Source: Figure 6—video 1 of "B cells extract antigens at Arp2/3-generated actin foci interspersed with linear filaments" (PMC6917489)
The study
The authors image F-actin in B cells that contact antigen held on a soft membrane, and test how actin polymerization and myosin relate to antigen uptake.

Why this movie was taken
It is part of the measurement of mechanical activity in the synapse. A live human Ramos B cell expressing Lifeact-GFP (labels F-actin) sits on a plasma membrane sheet made from HEK293T cells, attached to the chamber glass and loaded with anti-IgM F(ab')2 as surrogate antigen. The sheet is stained with the lipid dye DiI; the authors read local increases in DiI brightness as membrane deformation, though some bright DiI structures can exist before any action of the cell. No inhibitor is mentioned. TIRF imaging, so only signal near the glass is seen. Left: DiI (grey). Middle: Lifeact (grey). Right: merge, DiI magenta, Lifeact green. Clock in min:s, 00:00 to 04:52. No scale bar.

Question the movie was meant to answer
Does the presenting membrane change under the cell, and how do any changes relate in place and time to the cell's F-actin?

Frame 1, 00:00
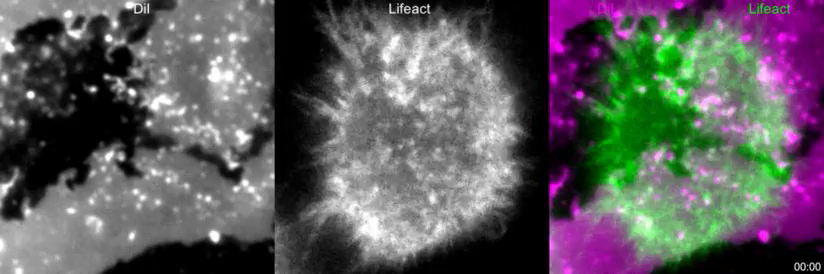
The B cell is already spread on its antigen, so clock zero falls after first contact. Its B cell receptors can bind anti-IgM carried by the HEK293T membrane sheet. In B cells generally, receptor signalling drives actin polymerization that spreads the cell; polymerization and myosin II contractility can then exert force on antigen clusters, helping to pull antigen off the presenting membrane for endocytosis. Because the sheet is flexible, such forces can bend it, and locally gathered membrane should brighten in DiI.

Lifeact shows a broad footprint with dense F-actin toward much of the periphery and thin spikes, probably filopodia or retraction fibres, around the edge. The interior has a dimmer meshwork carrying small foci and short, irregular patches, rather than one actin-cleared centre. These could be branched-actin structures, but a single frame cannot show their turnover or force.

The sheet is torn, and the cell spans both membrane and DiI-free gaps, where its actin persists; these gaps offer an internal comparison, although antigen may be absent there. DiI spots and curled edges lie under the cell, but similar spots lie outside it, so many may be pre-existing folds or vesicles. The informative events will be DiI spots that appear or brighten beneath the cell, and whether F-actin foci accompany or precede them.

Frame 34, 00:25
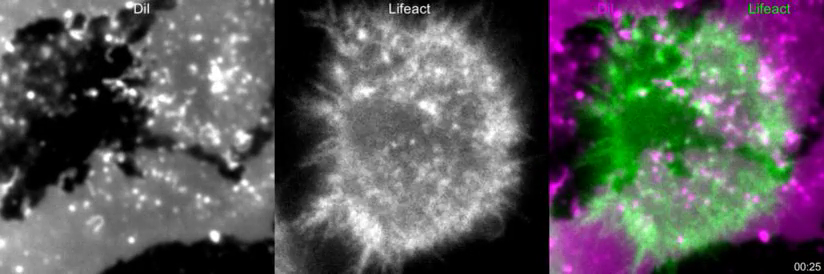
The B cell is rebuilding F-actin inside its contact while its overall footprint stays nearly constant. A weak patch beside the frayed membrane edge strengthens over the first 17 s or so and is still present, now elongated, at 00:25. Another focus, near the lower sheet's margin, is conspicuous by 4 s but fades by about 16 s, while broad patches in the upper interior shrink and break up. Such turnover within seconds suggests local bursts of polymerization and disassembly, probably through Arp2/3 branching, though Lifeact cannot identify the nucleator.

F-actin over the central DiI-free gap settles into a dimmer, smooth zone without strong foci. This refines the earlier comparison: focus formation may need antigen-bearing membrane, but altered adhesion or distance from the glass could also contribute.

Most DiI spots persist, but the sheet offers a first candidate deformation. Just inward of the frayed-edge patch, a short DiI strand comes into view at about 00:11-00:17 and lengthens by 00:25, while a small Lifeact focus brightens on it over the same seconds. The cell may be drawing out a membrane tubule there; because strand and focus appear together, the timing does not show that actin came first.

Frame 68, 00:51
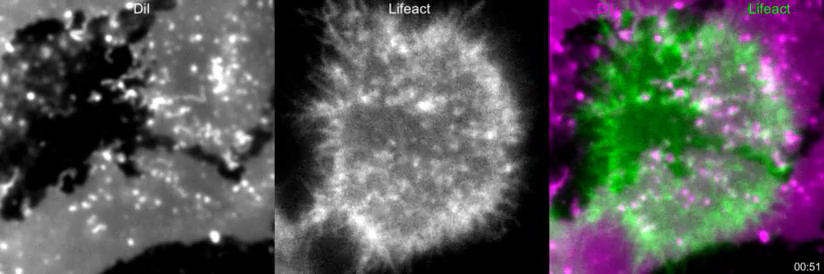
The B cell keeps its footprint while the sheet beneath it changes shape. The DiI strand inward of the frayed-edge patch roughly triples in length, reaching about a fifth of the cell's width by 00:51 with its far end bent into a hook. Such growth suggests a membrane tubule being drawn out. The small actin focus on it fades meanwhile, so continued extension does not need that focus.

Near the lower margin, a pre-existing DiI loop stretches inward between about 00:32 and 00:46, away from the dense peripheral actin, then collapses within about 4 s into two short, bright pieces. The peripheral actin beside it is still dense at that moment, so the collapse looks like release of a strained or attached membrane fold rather than a result of local actin loss. Within the tear, an isolated DiI fragment shifts toward the gap together with the actin patch beside it.

Some actin outlasts the general turnover. The patch at the frayed edge persists through all 26 s, spreading into a broader band around 00:33-00:37 and then gathering again, while its neighbour beside the central gap weakens from about 00:42. Polymerization is probably being renewed at the first site. The gap itself still lacks strong foci, and no uptake is visible.

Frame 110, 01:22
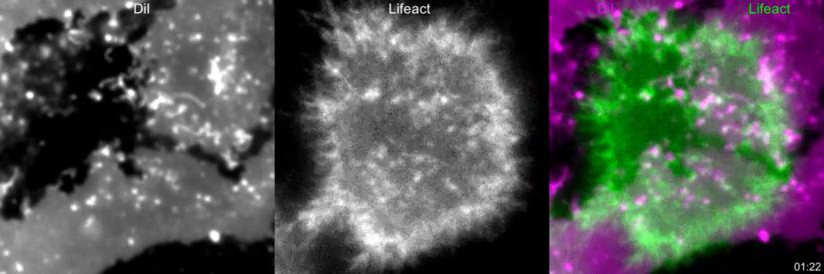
The B cell lets its longest-lived actin focus loosen while the interior keeps making smaller, shorter-lived ones. The patch at the frayed membrane edge stays compact until about 01:01, then stretches into a weaker band by 01:12-01:16, leaving a small spot at one end. Its neighbour beside the central gap, which had weakened, strengthens again around 01:01-01:06 and then fades, so polymerization can probably restart at or near a used site. The gap still lacks strong foci.

The DiI strand remains, its hooked end straightening until it forms a smooth arc at 01:22. If actin helped draw it out, its persistence does not need the patch to stay dense.

Elsewhere membrane gathers. The two pieces of the former lower-margin loop draw together into one compact bright spot with a faint halo, so that membrane has neither dispersed nor visibly been taken up. Over the lower sheet, neighbouring DiI spots converge and fuse into one large spot by 01:22, beside small actin foci. Beneath the peripheral actin opposite the tear, pre-existing spots also merge into a brighter cluster. Membrane drawn inward by the cell would explain such convergence, though spots sliding together passively could look similar.

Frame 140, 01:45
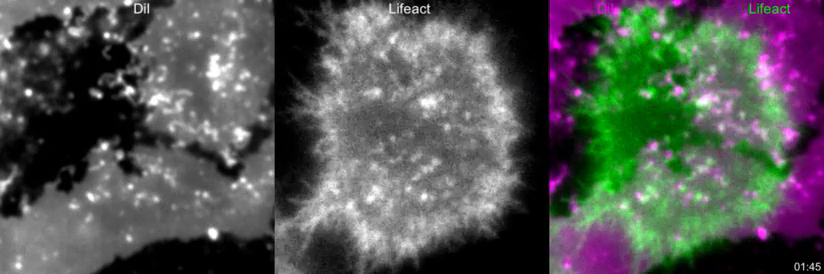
The B cell restarts actin assembly at a site it has used before and builds a new group of foci over the lower membrane sheet. The frayed-edge patch, which had loosened by 01:16, regathers around 01:37 and is compact and bright at 01:45. This strengthens the idea that some sites remain primed for polymerization, perhaps through engaged receptors, though signalling is not imaged.

Over the lower sheet, scattered foci brighten from about 01:33-01:37 and several last to 01:45, some aligning into a short row. Meanwhile the dense actin at the lower margin thins without obvious retraction, while the central gap stays free of strong foci.

The DiI strand now withdraws. It shortens from its free end from about 01:32 and has lost roughly half its length by 01:45, while the frayed-edge patch beside its base regathers. Membrane could be pulled back toward that patch, or an elastic tubule could recoil once whatever held its tip lets go; the movie does not separate these. DiI spots beneath the new foci mostly persist without clear brightening, so many actin bursts still lack an obvious membrane deformation.

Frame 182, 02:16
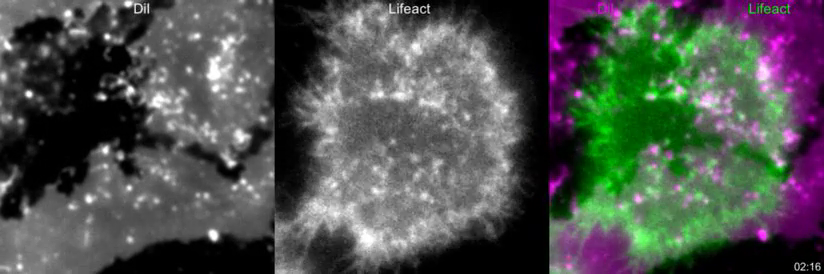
The B cell redistributes actin assembly along the border of the central gap. The frayed-edge patch stays bright until about 02:00, then narrows into a thin, dimmer band. Its neighbour beside the gap persists, and a new patch grows between them from about 02:06, so by 02:16 three form a broken row. The neighbour and the new patch sit close to DiI fragments at the torn edge, while the gap stays smooth and stands out more darkly. This strengthens the idea that foci need presenting membrane, probably through local receptor engagement, though edge geometry could also favour them.

The DiI strand finishes withdrawing and is only a short stub by about 02:00. Next to it, DiI fragments beside the frayed-edge patch begin to outline an incomplete ring, with small actin foci along one side.

At the lower-left margin, a streak of DiI grows out below the bright spot left by the old loop, from about 01:50 to 02:16, and exceeds the surrounding sheet by nearly half. Actin regains density at the same place over the same period. This close match makes the streak a good candidate for membrane gathered or stretched by the cell. Over the lower sheet, the foci and their short row last to about 02:06 and then weaken.

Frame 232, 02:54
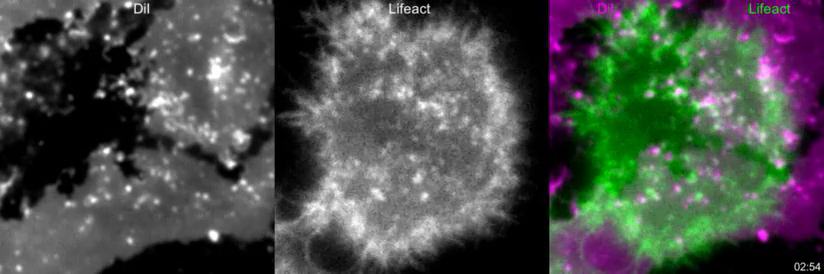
The B cell now concentrates actin assembly over the lower sheet into a few durable foci. Two stand out from about 02:22; one becomes compact and bright by 02:34-02:40, then weakens, while the other remains and a third strengthens by 02:48 beside the narrow tip of a notch in the sheet. Polymerization is probably being renewed at these sites while other foci turn over. Along the gap, the frayed-edge patch remains a thin band and the recently added patch persists, while the neighbour weakens somewhat. The gap stays smooth.

The membrane responds in places. Beside the focus that remains, two DiI spots become joined into one short rod by about 02:54. At the third focus, the sheet starts to brighten along the focus's outer rim. At the lower-left margin, the DiI streak disappears by about 02:35 as the dense actin band there thins, so the streak rose and fell with local actin. This supports a deformation maintained by the cell, although membrane brought closer to the glass could also brighten both signals. By 02:54 thin actin arcs border a dark notch at that margin.

A DiI strand just beyond the main cell edge thickens and bends around 02:40, where a faint Lifeact process overlies it. The cell may therefore reach this membrane, so it is not a clean cell-free comparison.

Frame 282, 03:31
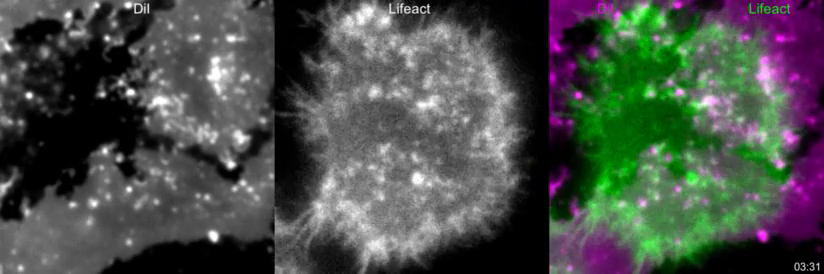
The B cell builds one unusually durable actin focus over the lower sheet, and the presenting membrane gives way beneath it. The focus, at the narrow tip of a notch in the sheet, strengthens further from about 03:00, is compact by 03:18 and is still the brightest at 03:31. As it grows, DiI directly under it falls from about three quarters to about half of the surrounding sheet's brightness, while a bright DiI rim forms along its side. The place, size and timing match the focus closely, making this the clearest membrane response so far. The focus may push the membrane aside, retract its torn edge or lift it out of the TIRF field. In B cells on antigen-coated gels, actin patches behave as force-bearing protrusions, moving embedded beads with no measurable delay (PMC6599028), so a protrusive focus is plausible.

Other foci turn over one site at a time. Of its two companions, one fades by about 03:06 and the other peaks near then and weakens; the DiI rod beside the first outlasts it. Another forms at the sheet's edge beside the central gap around 03:06-03:12, then dims. The frayed-edge patch condenses again by 03:31, its second clear recovery, while the gap stays smooth. At the lower-left margin, the arcs around the notch give way to thin fibres radiating outward, perhaps retraction fibres or filopodia.

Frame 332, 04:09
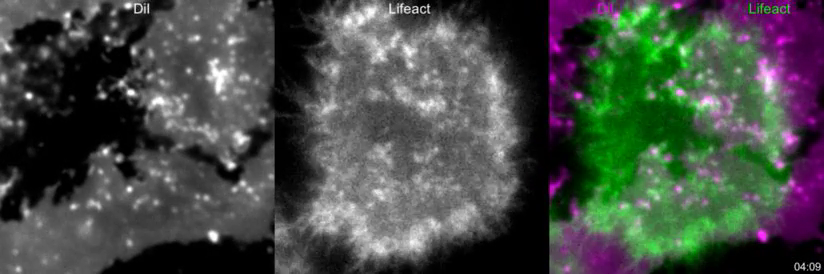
The B cell dismantles its most durable actin focus over the lower sheet, but the membrane it displaced does not recover at once. The focus loosens at 03:37, breaks into a short cluster by 03:43 and is largely gone by 03:55, so it seems to fragment as branched actin turns over faster than it is renewed. DiI at that site stays near half of the surrounding sheet's brightness until about 04:03 and has only begun to refill by 04:09, while its bright rim weakens soon after the focus breaks up. The membrane thus relaxes more slowly than the actin, as expected if torn or lifted membrane must flow or settle back.

Another focus strengthens nearby around 04:03, again pointing to local control. The frayed-edge patch stays dense throughout, elongating into a band rather than disassembling. Beside it, the DiI fragments that had outlined an incomplete ring close into a loop by about 03:41, which persists to 04:09. Actin lay along this membrane beforehand, making it a good candidate for cell-driven deformation, though loose membrane curling at the tear could look similar.

At the lower-left margin, the radiating fibres become less distinct as broad, clumped actin returns, and the old DiI spot beneath extends into a bright, elongated smear. The gap stays smooth, and no uptake is visible.

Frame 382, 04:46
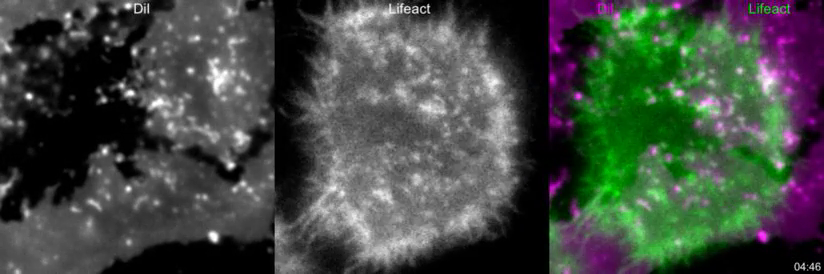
The B cell sustains actin assembly at the frayed-edge site while remodelling its lower-left margin again. The frayed-edge patch stays dense for the whole 37 s, sharpening into an elongated band around 04:33 and loosening only slightly by 04:46, so renewal there is probably keeping pace with disassembly. Over the lower sheet, one focus peaks around 04:21-04:33 and then dims, and moderate actin returns at the former durable site. DiI there continues to refill, reaching about three quarters of the surrounding brightness, so the earlier displacement is largely reversible and a weaker focus does not repeat it. The gap stays mostly smooth, with only a few faint foci near its lower edge from about 04:33.

At the lower-left margin, broad clumped actin gives way from about 04:33 to fibres radiating across a darkening notch. This repeats the earlier sequence, suggesting that the edge alternates between dense networks and filopodia or retraction fibres. The DiI smear there shrinks to a compact spot, while the fused DiI spot and the rod over the lower sheet lengthen and curve.

The DiI loop beside the frayed-edge patch persists. A thin actin arc appears along its outer side around 04:33-04:40, where smaller foci had lain before, strengthening the case that actin engages this deformed membrane. It cannot show what first shaped the loop, and no uptake is visible.

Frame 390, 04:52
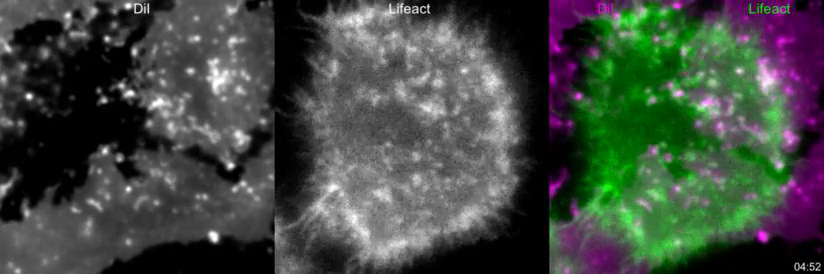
The B cell ends the movie still renewing actin at the frayed-edge site, with only small changes in 6 s. That patch stays dense but slightly looser, while a few small foci sharpen over the upper sheet: one beside a short actin streak, one compact spot nearer the margin and a faint curved one next to the patch. A focus over the lower sheet dims a little. The fibres at the lower-left margin persist, and the gap stays smooth.

The DiI spots and loop do not change detectably as these foci strengthen. Across the movie, actin foci turn over within seconds to tens of seconds and favour presenting membrane. DiI spots mostly persist as objects, but many move, fuse or change shape beneath the cell, and the strand, the lower-left streak, the ring-shaped loop and above all the reversible dimming under the durable focus lie at or beside actin. Actin peaks coincide with a DiI gain more often than chance, yet most show none. The cell therefore very probably deforms this membrane, although the type of force and antigen uptake cannot be established from this movie.

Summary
The B cell maintains a broad, stable contact while continually rebuilding the actin inside it. Receptor engagement with anti-IgM probably sustains this polymerization, and branched networks are the likely product, but neither signalling nor nucleators are imaged. At 00:00 the cell is already spread, with dense peripheral actin and irregular interior patches. By 01:22 many smaller foci occupy the interior; most change within seconds to tens of seconds. The frayed-edge site stays active almost throughout, loosening at about 01:12 and more weakly near 03:00, recovering by 01:45 and 03:31. By 02:16 foci form a broken row along the central gap. The membrane changes too: a DiI strand grows from about 00:11 to 00:50, curves and withdraws by 02:00; a lower-margin loop stretches, then collapses at 00:48-00:52 into pieces that gather as a bright spot; a streak comes and goes around 02:13; fragments close into a loop by 03:41. Beneath a durable focus, DiI falls to about half by 03:26, stays low after the focus breaks up and largely refills by 04:46.

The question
Yes, the presenting membrane changes under the cell, and some changes match F-actin in place and time. The clearest is loss of DiI directly under the durable focus at 03:31, with a bright rim: it deepens as actin accumulates and recovers after actin disperses. The lower-left streak also rises and falls with local actin (01:50-02:35). DiI spots under the cell wander about twice as far as those outside, although few outside spots are available. Across the interior, 17% of actin peaks come with a DiI gain above 10% in 21 s, against 8% of control points. The link is weak, and DiI brightening coincides with or slightly precedes the actin peak, so actin does not clearly come first. Most foci show no visible response. The movie cannot establish the direction of force, myosin's role or antigen uptake.

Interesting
1. The durable focus sits where DiI dims rather than brightens, so counting only DiI increases would miss it. It may push membrane aside, retract the torn edge or lift membrane out of the TIRF field. The dimming is clear, the mechanism uncertain, and it happened once, beside a tear. In B cells on antigen gels, actin patches act as force-bearing protrusions (PMC6599028). Axial imaging of DiI with labelled antigen would separate the options.

2. The central gap lacks strong foci, most strikingly at 02:16. Actin peaks are about three times rarer per area over bare glass than over membrane, suggesting that they need local antigen. On gels, too, few actin patches form without antigen (PMC6599028). Confidence is moderate for this cell and low as a rule, because some patches lie over the upper tear among DiI fragments. Antigen-free membrane, patterned antigen and a measure of cell-to-glass distance would test it.

3. The lower-left margin twice shifts from dense actin to radiating fibres, near 02:54-03:31 and 04:33-04:52. It may alternate between branched protrusion and filopodia or retraction fibres. The shift is visible, but fibre identity and periodicity are uncertain. Longer imaging with a cell-membrane marker and acute Arp2/3 or formin inhibition could distinguish these.

